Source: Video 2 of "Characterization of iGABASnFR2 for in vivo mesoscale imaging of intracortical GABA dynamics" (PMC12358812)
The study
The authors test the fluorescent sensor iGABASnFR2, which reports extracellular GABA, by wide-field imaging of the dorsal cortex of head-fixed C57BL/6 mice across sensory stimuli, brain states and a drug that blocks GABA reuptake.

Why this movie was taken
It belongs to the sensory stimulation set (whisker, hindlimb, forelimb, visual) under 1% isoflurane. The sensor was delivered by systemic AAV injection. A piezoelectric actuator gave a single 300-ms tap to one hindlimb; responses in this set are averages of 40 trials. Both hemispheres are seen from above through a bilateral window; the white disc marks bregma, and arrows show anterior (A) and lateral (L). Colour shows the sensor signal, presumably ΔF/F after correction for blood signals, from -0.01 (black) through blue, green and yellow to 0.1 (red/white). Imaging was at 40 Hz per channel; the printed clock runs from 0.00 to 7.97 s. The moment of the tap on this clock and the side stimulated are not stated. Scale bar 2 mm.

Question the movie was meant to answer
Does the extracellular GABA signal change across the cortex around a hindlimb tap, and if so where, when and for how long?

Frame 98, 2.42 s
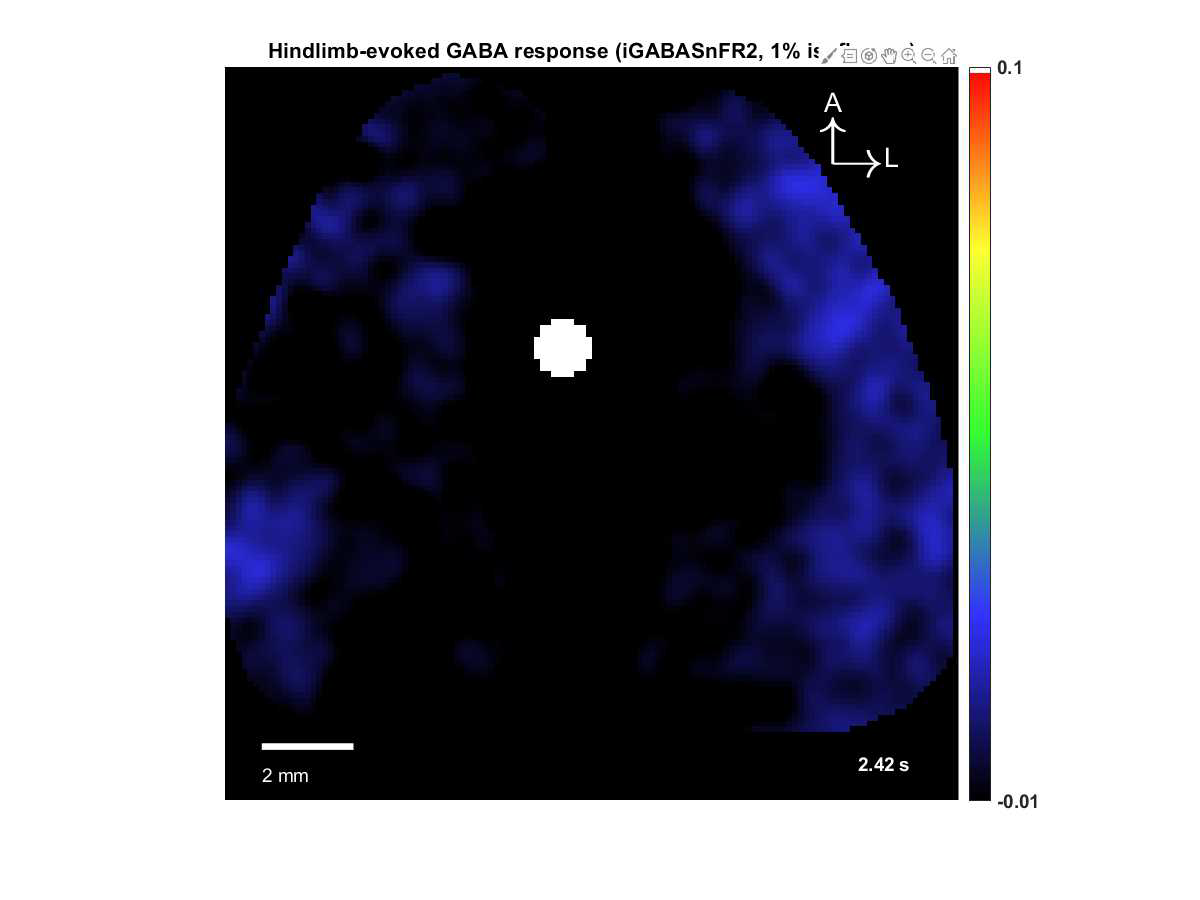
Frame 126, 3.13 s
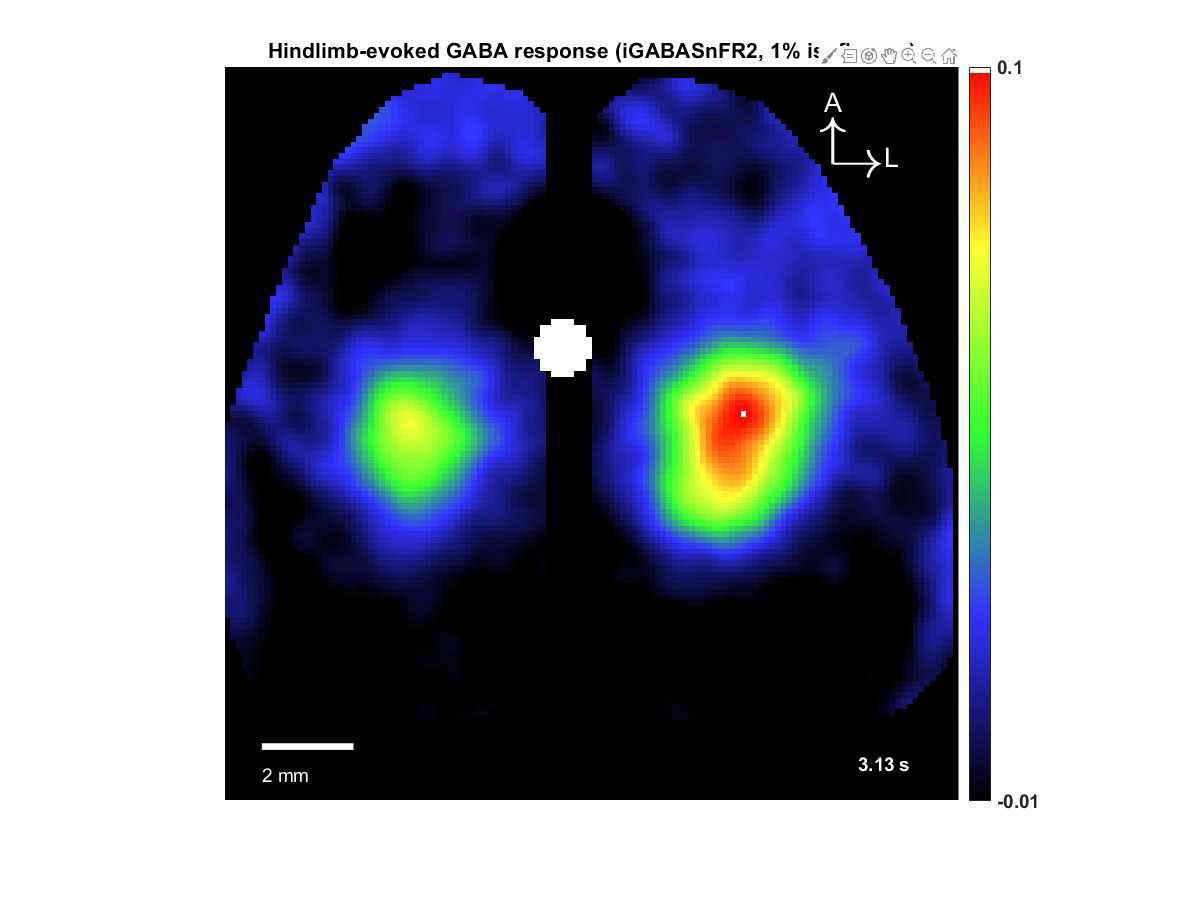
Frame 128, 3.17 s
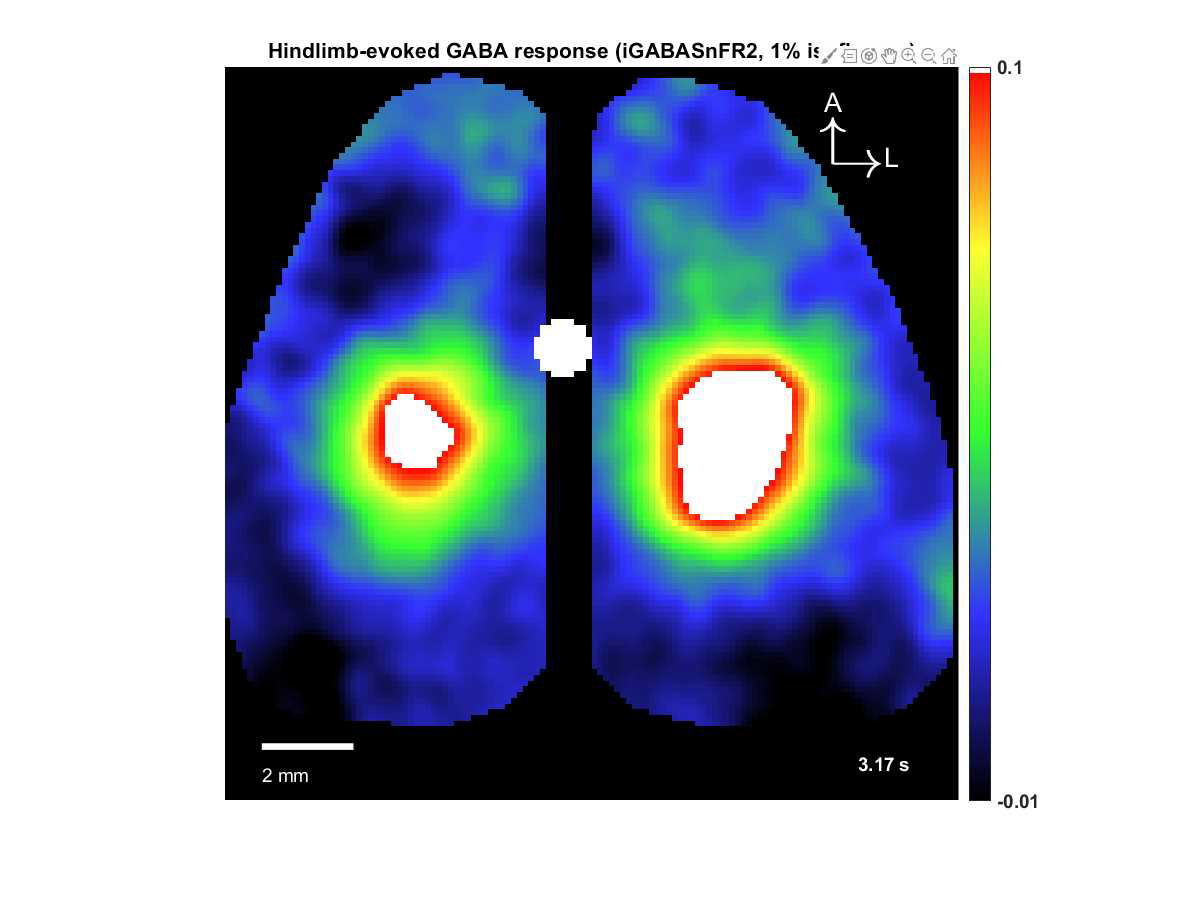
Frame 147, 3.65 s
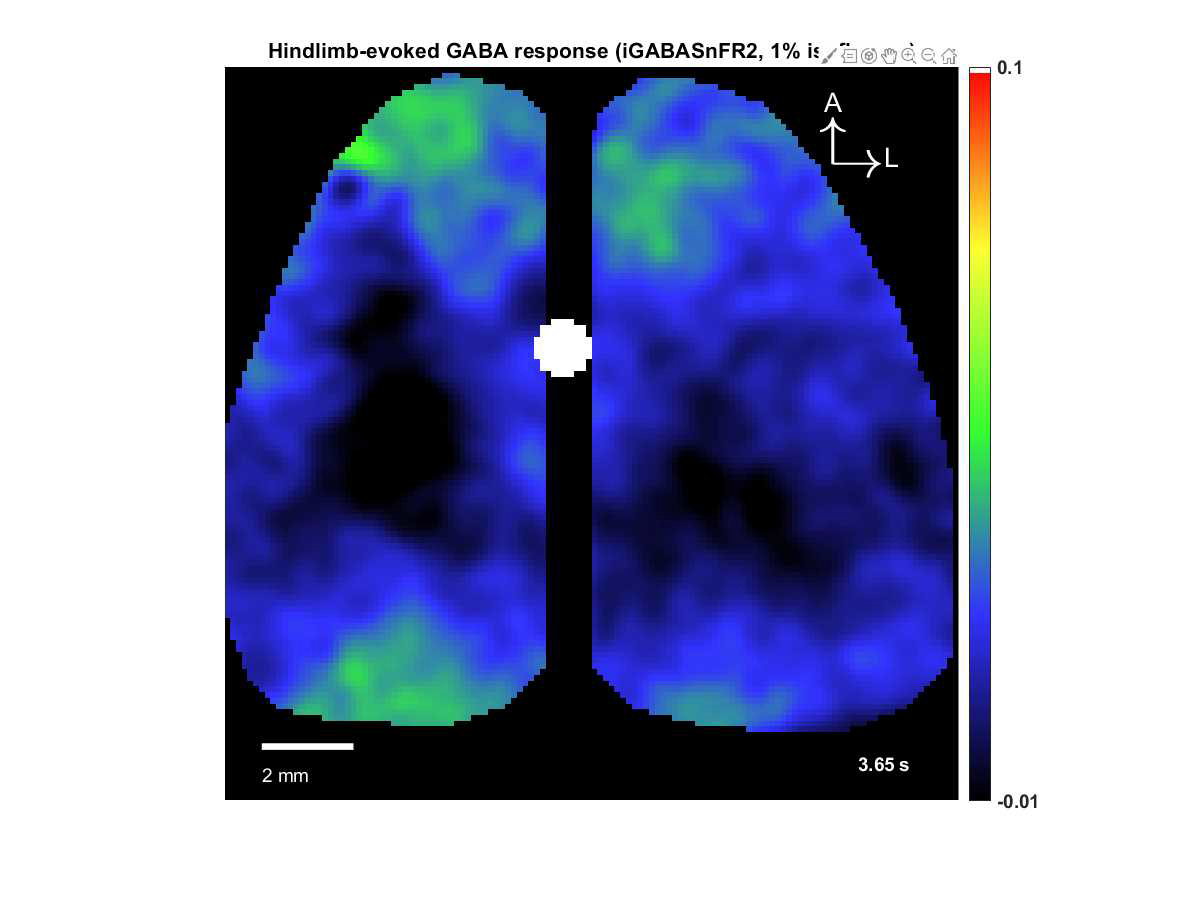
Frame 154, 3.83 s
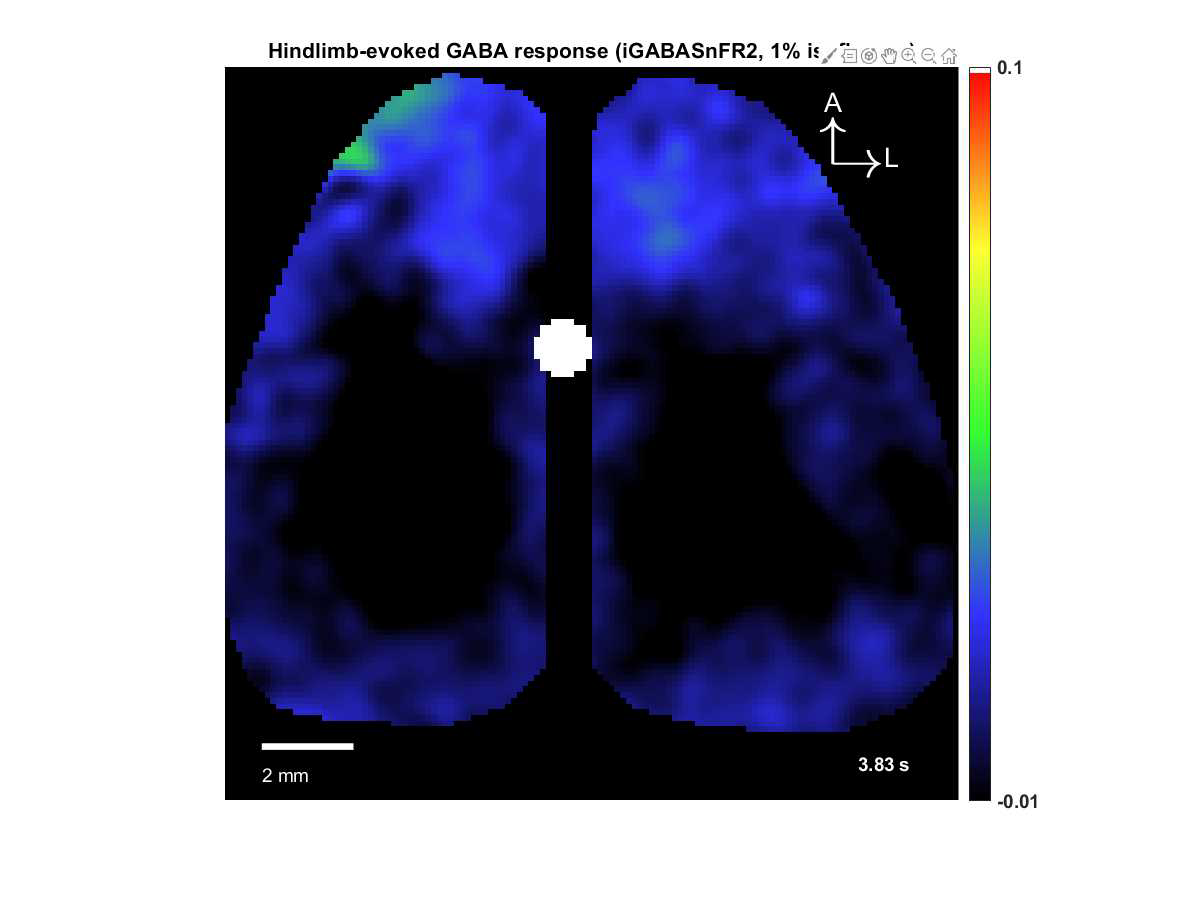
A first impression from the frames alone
A one-sided tap raises extracellular GABA in both hindlimb areas, the left trailing by about one frame and nearly as strongly. Seen: the right focus appears by 3.05 s and the left is clear by 3.08 s. At 3.13 s they reach about 0.1 and 0.07, and both exceed 0.1 by 3.17 s, with the left crossing each level about 25 ms later at nearly the same rate. Known: callosal axons link mirrored somatosensory areas and excite interneurons, and voltage imaging shows the same contralateral-first order (PMC6814845). Inference: the second hemisphere may receive proportionally strong inhibition, so callosal input could recruit interneurons efficiently. Spread of the vibration to the other limb, or a shared subcortical route, could also give two foci. The stimulated side is not stated.

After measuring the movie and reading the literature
Left-paw tap raises GABA in both hindlimb areas
In this one anaesthetised mouse, a tap to one hind paw raised the GABA signal in the hindlimb area of both brain halves, the right about a fortieth of a second before the left, which the source paper already reports and plots; the colours clip, so the movie cannot show that the two sides were about equally strong.

When one hind paw is tapped, touch signals cross to the opposite hemisphere and then, by the corpus callosum or other routes, reach the other side. Does the GABA signal show this order, and is the second side nearly as strong?

The tests that would settle the cause could not be run: there is no tap of the other paw, no silencing of one hemisphere, no accelerometry and no unclipped scale. The mechanism is therefore untested.

What is seen, in 1 of 1 hindlimb movies, is two foci behind and lateral to bregma, both well above spontaneous focal contrast. The right leads; the left crosses each level 21-24 ms later, and every region choice gave the same sign. That lag is under one frame. A simple delay fits best, but only four points are unclipped and the baselines are hidden, so a baseline difference could account for part of it.

Near-equal strength cannot be read. Both foci clip, the right from frame 127, the left from 128, both until 137. The clipped patch is smaller on the left up to frame 136 and larger at 137, and the decays then nearly overlap, with a cortex-wide rise added.

In 3 of 3 other movies (whisker, visual, forelimb) the right focus is larger and ahead at mid-rise. The exceptions are a 4-ms left lead at the lowest visual threshold and a left forelimb focus that is not a mirror image.

The tap's time and side are given: labelled at 2.98 s, 3.0-3.3 s in the supplement, left limb in Fig. 2a. Methods name the right eye for the visual stimulus, which does not fit that drawing.

The source paper reports the finding: these foci in Fig. 2a, both sides plotted for nine mice, and the weaker, later ipsilateral response attributed to callosal transmission. The group ipsilateral peak is about 0.56 of the contralateral. Its statistics support weaker but not slower (time to peak p=0.35) and do not single out hindlimb (interaction p=0.78).

The nearest independent paper, PMC3400596, gives an ipsilateral hindpaw voltage response 0.61 as large and 8 ms later in rats; mouse voltage imaging shows the same order. Callosal axons recruit inhibitory cells in slices of another area. Ipsilateral GABA is thus about what known excitation predicts, an inference across species and methods. Efficient callosal recruitment is neither shown nor excluded; vibration and subcortical routes stay open. I score this low: an ordinary, published result whose one added claim rests on a clipped display.

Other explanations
1) Vibration reaching the other paw or body (about 15-20% as main contributor). For: hindlimb has the highest ipsilateral share of the three touch areas; the supplement describes a 300-ms burst of 1-ms pulses (Methods say a single square pulse); no accelerometry was found. Against: the left focus is delayed; visual stimulation is bilateral too, though that is weak evidence, since light may reach both eyes. Untested.
2) Ipsilateral ascending or subcortical route (about 20%). For: PMC3400596 names both cortical and subcortical origins and finds an ipsilateral lag of about 8 ms. Untested.
3) The lag is a threshold effect of a weaker or lower-baseline left signal (about 15%). For: hidden baselines, a delay-free affine copy fits almost as well, and the group time to peak does not differ. Against: the left increments grow one frame later and a pure shift fits best.
4) Blood signal or excitation artefact (under 5%). Against: cpSFGFP traces stay near flat with small fluctuations.
5) Apparent equality from clipping plus the later cortex-wide rise (about 85% for the 'nearly as strongly' part). Against: the left overtakes in clipped area at frame 137, and late decay overlaps.

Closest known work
Nearest: the source itself, PMC12358812 (opened): same finding, same response, group numbers and callosal reading. Nothing is left as new except an uncommented hindlimb share, which its statistics do not support.
Nearest independent: PMC3400596 (opened by passages), voltage dye, urethane-anaesthetised rats: contralateral hindpaw 0.33% at 13.5 ms, ipsilateral 0.20% at 21.4 ms, ratio 0.61. Same order and similar share; differs in species, signal and electrical stimulation, has two ipsilateral foci, and ipsilateral responses to weak stimuli were not easily detected.
PMC6814845 (opened by passages): voltage dye, isoflurane-anaesthetised mice; hindlimb stimulation gives a contralateral primary and an ipsilateral secondary S1 response. Same order; no GABA signal.
PMC5869903 (opened by passages): slices; callosal axons recruit parvalbumin interneurons in retrosplenial cortex. Supports the mechanism in another area, without sensory stimuli.
PMC12999171 (opened by passages): sensor paper; whisker-evoked GABA in contralateral barrel cortex, no comparison of hemispheres in the passages read.

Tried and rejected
Recovering clipped peaks by Gaussian fits: left/right ratios from 0.4 to 1.0; a check on the unclipped forelimb movie worked on the right focus but underestimated the left (0.040-0.057 against 0.067), so not used. The first colour decoding used wrong bar limits and was redone. A spontaneous-maximum check returned 0.1 because it included the bregma disc; replaced by focus-minus-surround contrast. Distances in mm were not used: the drawn scale bar implies a field about 16 mm wide (my reading of), while the paper gives 8.6 mm. Searches for the hindpaw interhemispheric-inhibition study and for glutamate limb maps found no matching paper.

